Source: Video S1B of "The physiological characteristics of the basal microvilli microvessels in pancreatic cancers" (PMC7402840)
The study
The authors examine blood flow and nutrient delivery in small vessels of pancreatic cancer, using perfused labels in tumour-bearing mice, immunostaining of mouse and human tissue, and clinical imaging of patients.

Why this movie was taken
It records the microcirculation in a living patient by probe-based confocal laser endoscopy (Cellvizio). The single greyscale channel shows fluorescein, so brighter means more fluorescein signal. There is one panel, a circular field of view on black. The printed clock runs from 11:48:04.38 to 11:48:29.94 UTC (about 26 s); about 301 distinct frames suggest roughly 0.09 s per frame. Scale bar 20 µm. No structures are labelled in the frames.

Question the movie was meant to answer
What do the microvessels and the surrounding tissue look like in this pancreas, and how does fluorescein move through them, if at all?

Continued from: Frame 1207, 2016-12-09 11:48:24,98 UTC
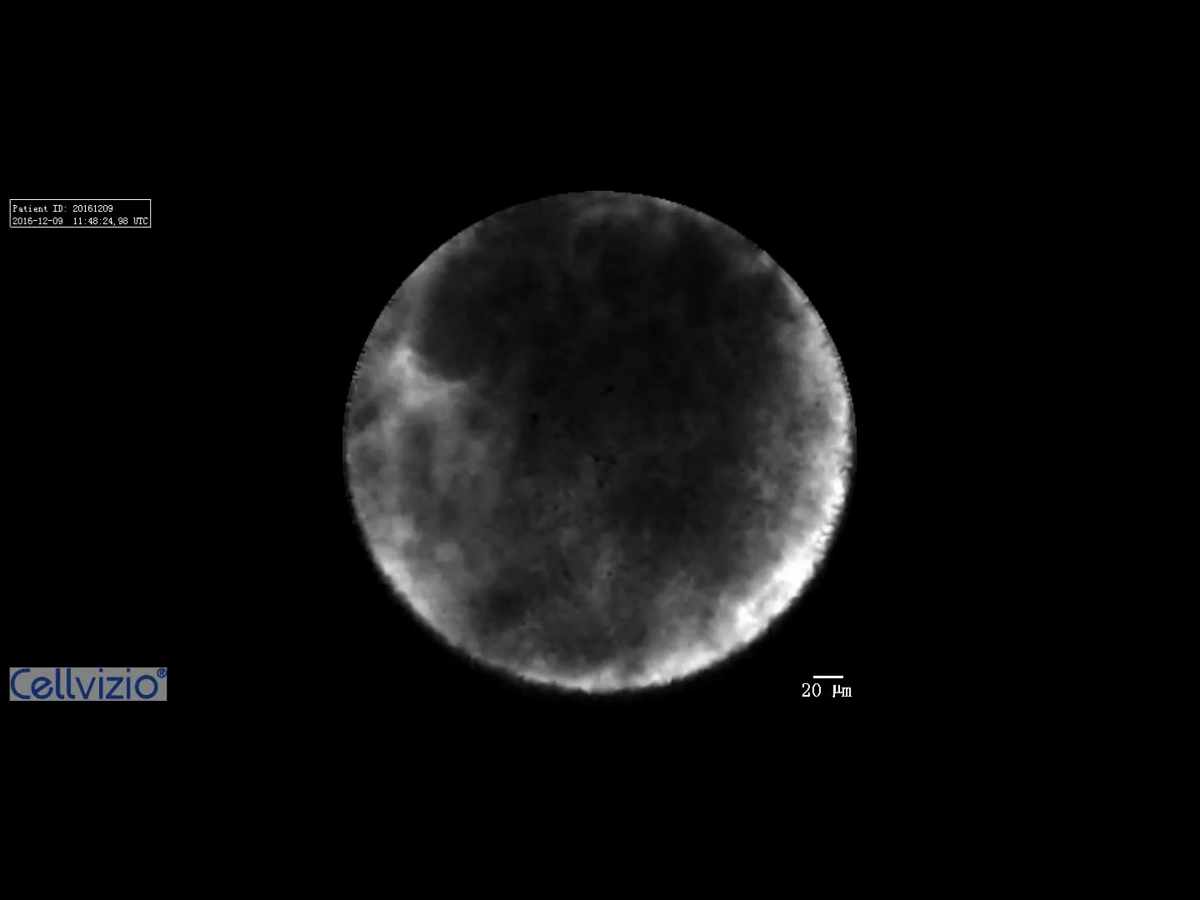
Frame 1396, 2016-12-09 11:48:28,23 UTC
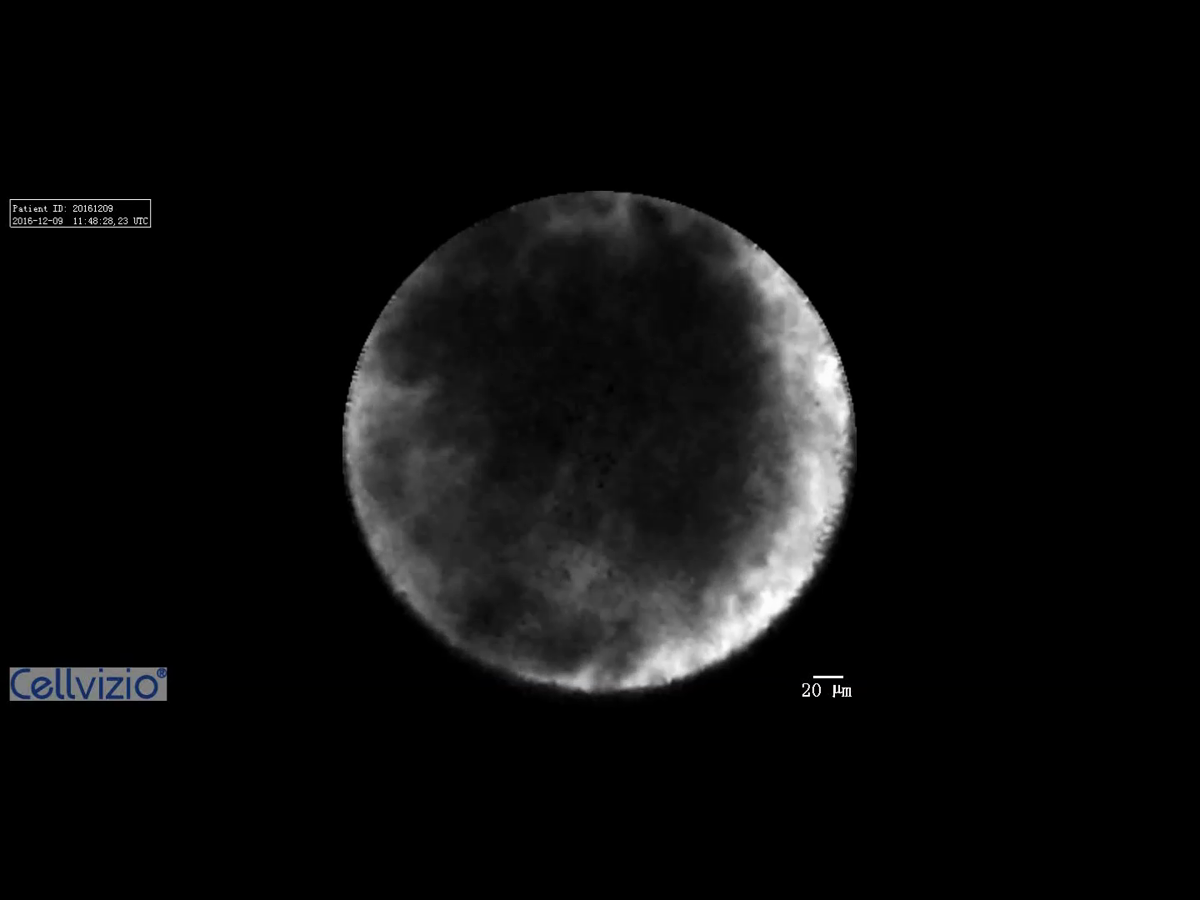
The pancreas keeps rocking beneath the probe, though its swings are smaller, and no fluorescein front crosses the dye-poor compartment. Tissue near the upper border eases inward by about 20 µm by 26.1 s on the clock and lingers. It moves out some 10 µm by 27.1 s, then turns inward again by about 15 µm at 28.2 s. The outward positions near 25.0 and 27.1 s keep the spacing of about two seconds, and small jerks near 25.5, 26.9 and 27.5 s fit the faster beat. A pulse on top of breathing therefore still fits, though hand motion remains possible.

The lobe opposite keeps step. It shifts partly out of view near 26.1 s, then returns by 27.1 s with similar dark bodies beneath it. It covers somewhat less distance than the upper border, so the compartment moves as one while stretching or shearing slightly. In the last second the lobe slides toward the field edge again and sinks some 25–30 µm.

A faint glow develops low in the patch but stays near the probe specks while tissue moves, so contact or probe background explains it better than dye entry. No red-cell shadows reveal flow.

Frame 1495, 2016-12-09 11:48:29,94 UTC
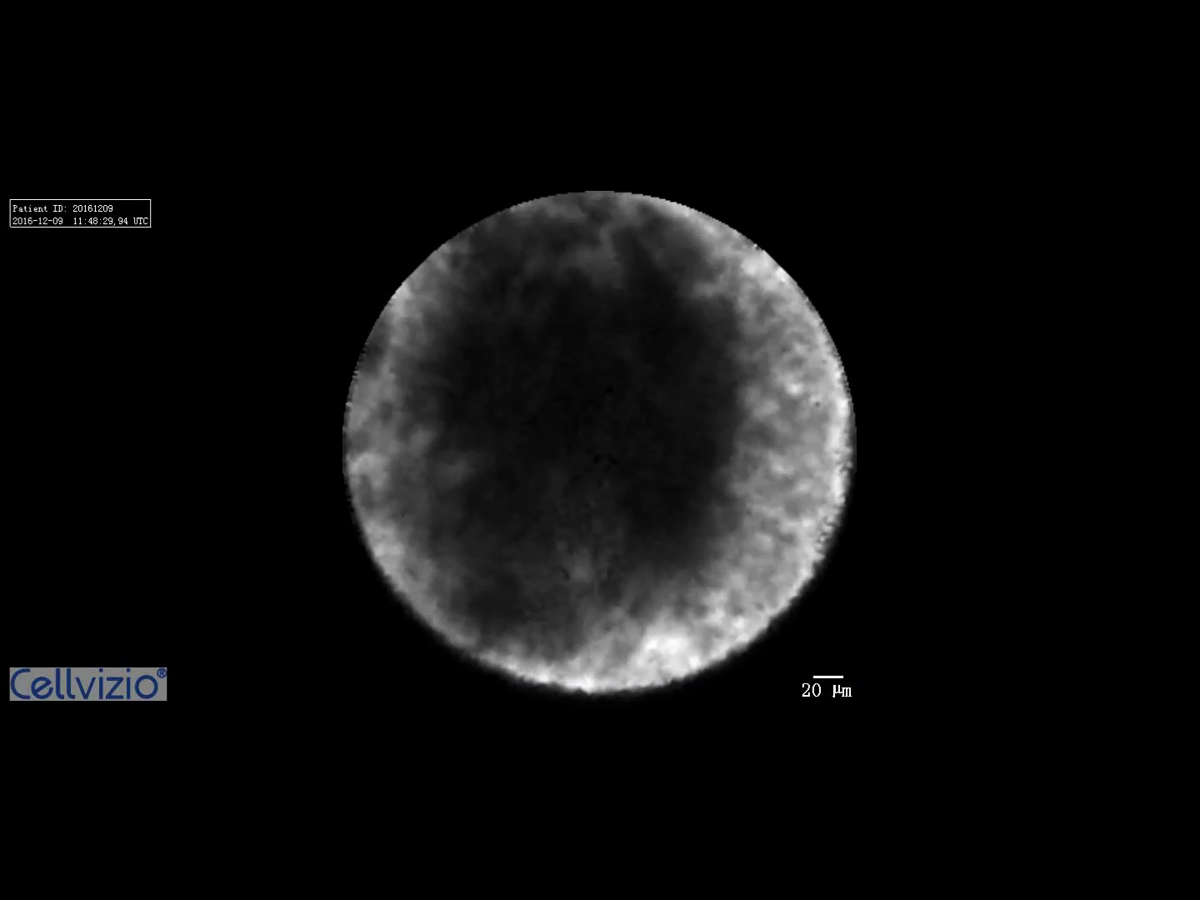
The pancreas slides down and inward under the probe for about half a second, carrying tissue that already holds fluorescein. It then swings outward some 15–20 µm by 29.1 s on the clock, slips partly back by 29.5 s and nearly settles. The anchored strand ends about 25 µm from its earlier position. The dye-rich border advances, mostly by 28.7 s, and shows a fine mesh around dark spots about 5–10 µm across, probably cells amid leaked dye.

From 29.0 s, bright tissue also enters on the opposite, upper side, leaving the patch about 210 µm wide. This side has sunk about 20 µm and swings into view with the outward motion, so sliding alone explains much of the narrowing; compression or a change of depth may add to it. The rim again nearly follows the probe's outline, so uneven contact may contribute more than I recently allowed.

The low central glow fades without spreading, further evidence against dye entry. By the end of the recording, the patch shows no dye uptake, and no red-cell shadows establish flow. Neither vessel perfusion nor tumour identity can be settled here.

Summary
In a perfused pancreas, plasma carries fluorescein into capillaries, and the dye leaks into the matrix between cells; red cells exclude it and show flow as moving shadows. Here the tissue bordering a dye-poor compartment, roughly 200 µm across, already holds dye at 04.38 s on the clock. Mottled or mesh-like signal there surrounds dark spots of about 5–15 µm, probably cells.

Most of the change over 26 s is the organ sliding under the probe. Dye-rich tissue moves in and out from 07 to 15 s, at times covering the field centre; an intensely fluorescent area crosses one edge for about a second from 13.05 s. By 15.24 s the dye-rich tissue has withdrawn and the compartment's opposite margin, with its lobe and bright band, is exposed. Further swings repeat about every 2.3 s and become smaller after 25 s. Jerks about 0.69 s apart ride on them, near 87 per minute, and are probably the heartbeat; the slower swing could be rapid breathing or the operator's hand. No dye front enters the compartment. Its interior instead dims by a third or more between 07 and 29 s while the rim stays bright, perhaps through bleaching, contact or depth.

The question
The movie answers the question partly for tissue and hardly at all for vessels. It shows fluorescein-loaded tissue around a compartment that stays dim, best seen at 07.80, 15.24 and 29.94 s. Strands and branched bands at 15.24 and 20.71 s could be capillaries, septa or matrix holding leaked dye; none has a clear vessel wall or traceable red-cell shadows. Fluorescein moves with the tissue, and the frames show neither bolus, filling nor washout.

The paper's other recording, presumably the healthy pancreas, makes this absence more telling. There, rounded bodies that look like acini, mostly tens of micrometres across, are separated by bright septa, and smooth-walled bright vessels about 15 and 30 µm wide carry granular contents, despite comparable motion. Nothing like those vessels or regular acini appears here. That contrast fits cancer with sparse or collapsed vessels, as pressure from collagen and hyaluronan produces in tumour models (PMC5577321), but one field per patient without histology cannot establish it. Flow too fast or too fine for the recording may still be present.

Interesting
1. The dye-poor compartment takes up no evident dye in 26 s. Its faint inner texture moves with the tissue, and its upper margin travels as far as the tissue does, so it is probably real rather than an empty gap. Its side margins move less than half as far, so uneven probe contact shapes part of it. It could be a tumour nest or poorly supplied tissue. Confidence is moderate. Test by repositioning the probe, imaging from injection for several minutes, and taking a targeted biopsy.

2. The lobe side of the compartment keeps step with the upper border but moves only about 60% as far, while a strand stays joined to one corner. Stiffness may differ between compartment and stroma, with the strand an anchoring septum. Confidence is low, because depth differences could look similar. The beat-like jerks offer a natural test: track motion against ECG and ventilation, plus elastography and collagen staining.

3. Dye outlines dark bodies beside the compartment, including elongated ones near 25 s. Leaky vessels may supply the stroma while cells exclude dye. Confidence is moderate for leaked dye, low for cell identity. Test by comparing fluorescein with a large dextran in tumour-bearing mice, then staining CD31 and cytokeratin.

